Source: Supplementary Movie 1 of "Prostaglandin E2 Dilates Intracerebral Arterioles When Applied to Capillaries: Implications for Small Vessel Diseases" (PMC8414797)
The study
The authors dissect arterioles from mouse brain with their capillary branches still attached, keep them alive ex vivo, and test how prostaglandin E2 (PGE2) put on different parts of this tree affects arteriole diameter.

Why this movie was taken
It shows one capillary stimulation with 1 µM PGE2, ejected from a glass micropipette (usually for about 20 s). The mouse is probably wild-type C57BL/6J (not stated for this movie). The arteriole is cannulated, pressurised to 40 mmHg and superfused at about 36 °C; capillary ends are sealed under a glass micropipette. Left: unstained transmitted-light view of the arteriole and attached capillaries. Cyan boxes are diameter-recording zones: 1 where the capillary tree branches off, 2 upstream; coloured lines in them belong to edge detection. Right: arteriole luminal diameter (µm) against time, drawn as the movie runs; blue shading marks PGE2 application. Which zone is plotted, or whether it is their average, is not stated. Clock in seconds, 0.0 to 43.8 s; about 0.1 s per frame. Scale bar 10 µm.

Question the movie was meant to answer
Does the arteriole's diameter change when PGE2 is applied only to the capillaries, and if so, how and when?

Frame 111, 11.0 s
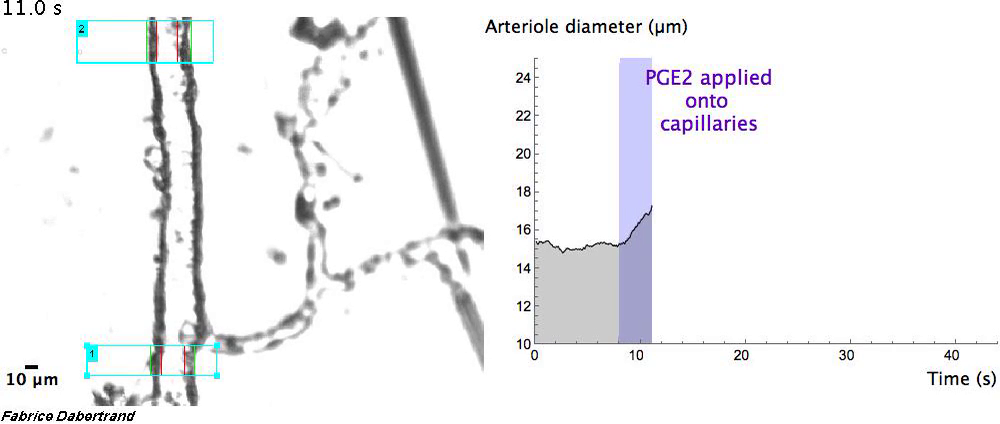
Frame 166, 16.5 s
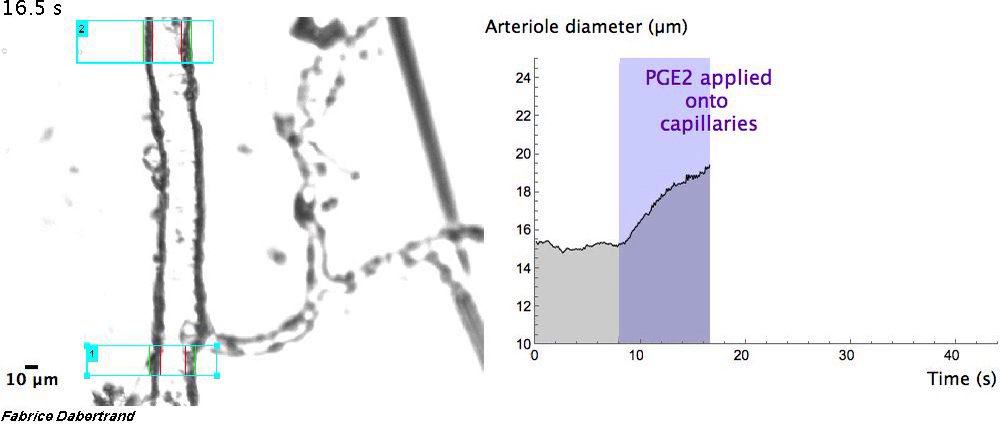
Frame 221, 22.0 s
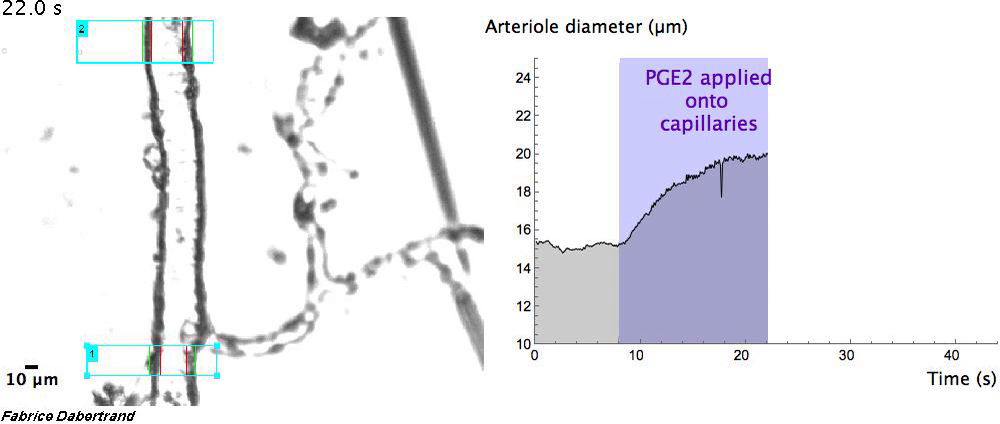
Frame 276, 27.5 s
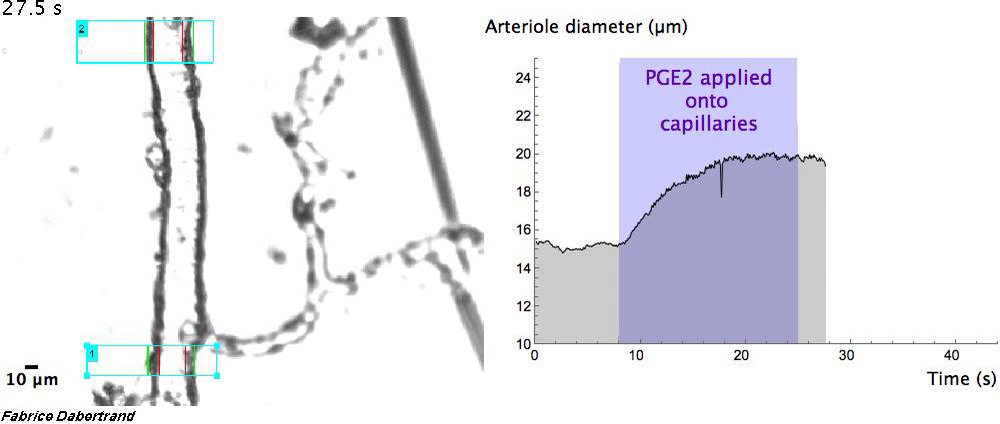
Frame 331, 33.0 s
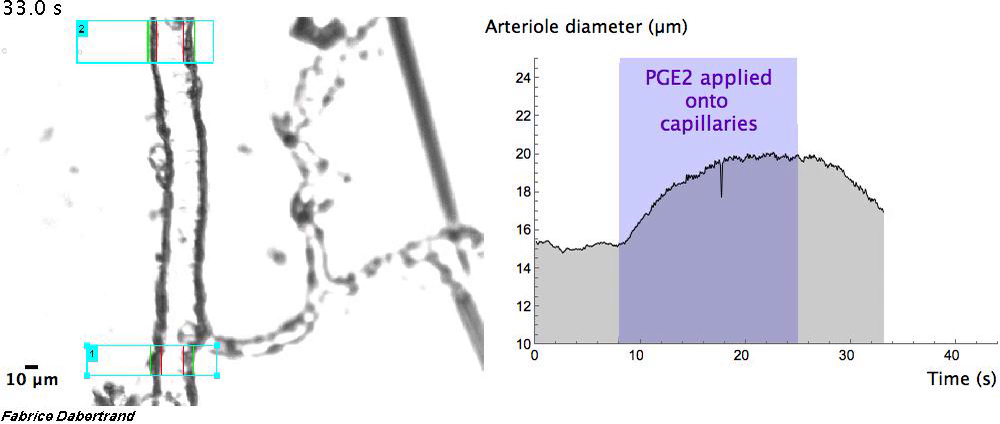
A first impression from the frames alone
PGE2 aimed only at capillaries gives a large, sustained and fully reversible dilation of the parent arteriole. Seen: diameter is flat near 15.2 µm before ejection, rises to 19.6–20 µm (about 30%), holds until ejection stops, and returns to 15–15.4 µm by about 40 s. The pipette is already beside the capillaries from about 3.7 s without effect and stays there through recovery, so the response follows the ejection rather than contact. Established: PGE2 can relax or constrict depending on receptor, and PGE2 on whole cortical slices has been reported to constrict arterioles, so dilation is not the obvious outcome. Inference: capillary cells sense PGE2 and send a relaxing signal upstream. This is one run with no vehicle or direct arteriole application shown.

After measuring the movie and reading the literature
Brain capillaries given PGE2 widen their feeding arteriole
When the signalling lipid PGE2 is puffed onto the far ends of capillaries in a vessel tree dissected from mouse brain, the larger arteriole feeding them widens by about a third near the branch and narrows again afterwards; this is the main published result of the source paper.

A brain arteriole is signalled to by its own capillaries. Here PGE2 is puffed onto the capillary ends of an isolated, pressurised mouse arteriole. The first reader saw a large, sustained, fully reversible dilation and inferred that capillary cells sense PGE2 and send a relaxing signal upstream.

What the movie cannot test comes first: it is one puff on one vessel, without vehicle, dye, receptor block or a cut capillary link.

The dilation is real. The plotted diameter rises from 15.18±0.15 to 19.87 µm, about 31%, and ends at 15.21 µm. Raw wall tracking shows it in 5 of 5 bands with three reference images, in inner and outer widths, without repeated frames or brightness drift. Pipette arrival widened none of the 5 bands.

Two parts need correcting. 'Fully reversible' fails in 3 of 5 bands: the two nearest the branch return to or below baseline, while those upstream keep 13-29% of the rise when the movie ends. The plot hides this because it follows zone 1. Second, a loose capillary end beside the puffer bends at about 7 s, a second before the blue shading, and springs back at 25.2 s. The arteriole starts widening at 7.65-8.25 s.

Some measurements sit awkwardly with simple spread from the branch. Upstream bands did not start later here, and in Movie 3 zone 2 rose no later than zone 1. Onset here is faster than the paper's mean of 5.27±1.35 s. Conduction may be too fast to resolve, but that is inference. Movie 3 also recovers later upstream in 2 of 2 panels, yet its end residuals do not match, so the uneven recovery is not replicated.

The paper's figures supply the missing tests. PGE2 on the arteriole or in the bath constricts it, so drug spread predicts the opposite sign. An EP1 antagonist abolishes the dilation; vehicle does nothing in vivo; barium reduces the response at the branch and nearly removes it upstream. A capillary-borne signal is about 90% likely. Which cell senses PGE2, and the calcium step in the authors' scheme, are untested; I found no cut-link test or ex vivo vehicle puff.

The finding is the paper's title, and the movie is cited for it. Related papers report conducted dilation from capillaries with TRPA1 agonists and potassium; a 2025 paper cites the site-dependence of PGE2. What is left is a minor, one-vessel detail about recovery. I score it low.

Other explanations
(a) PGE2 spreads to the arteriole and relaxes it directly: about 3%. For: no dye, open bath. Against: direct and bath PGE2 constrict. 
(b) Jet pressure or mechanical stimulation of capillaries: about 4%. For: the jet visibly moves a loose capillary end and dilation follows in about 1 s. Against: EP1 block abolishes the response to the puff and the dose curve is steep; vehicle inert in vivo; arteriole does not snap back when flow stops. 
(c) Tracking or focus artefact: about 1%. For: overlay lines jump in steps. Against: raw inner and outer walls and the plot agree. 
(d) Spontaneous vasomotion: about 2%. For: single puff. Against: baseline SD 0.15 µm against a 4.7 µm rise; repeats in Fig 1B and 3A. 
(e) For uneven recovery only: late PGE2 spill constricting the branch end, slower relaxation kinetics of the more dilated upstream part, or wall geometry. Untested, one vessel.

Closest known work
Nearest: PMC8414797 (source, opened): the same result and movie; nothing in the finding is left as new, only the uneven recovery and timing details of this one vessel. 
PMC7935492 (Thakore 2021, passages opened): same type of preparation, TRPA1 agonists on capillary ends dilate the upstream arteriole; different agonist and receptor. 
PMC9225307 (2022, passages opened): 10 mM K+ on capillaries dilates the upstream arteriole; no PGE2 experiment in the passages read. 
PMC12017770 (eLife 2025, passages opened): PGE2-mediated constriction in slices and in vivo; cites the source for site-dependent action. 
Dabertrand 2013 and Longden 2017: known only through citations, not opened.

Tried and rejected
Script out of memory. First trace digitisation had gaps, redone. Threshold width of the first capillary segment was too noisy for a diameter; kymographs and displacement used instead. Order of onset along the arteriole was sought and not supported: upstream bands fit 0.1-0.5 s earlier, against spread from the branch. Movie 3 zone-1 overlay lines with HB-EGF appear stuck; raw walls used, which dip before rising and sit at the frame edge. Movie 3 has no clock, so no latency in seconds is claimed. Jet push as the cause of the branch shift was rejected: it does not reverse when flow stops.

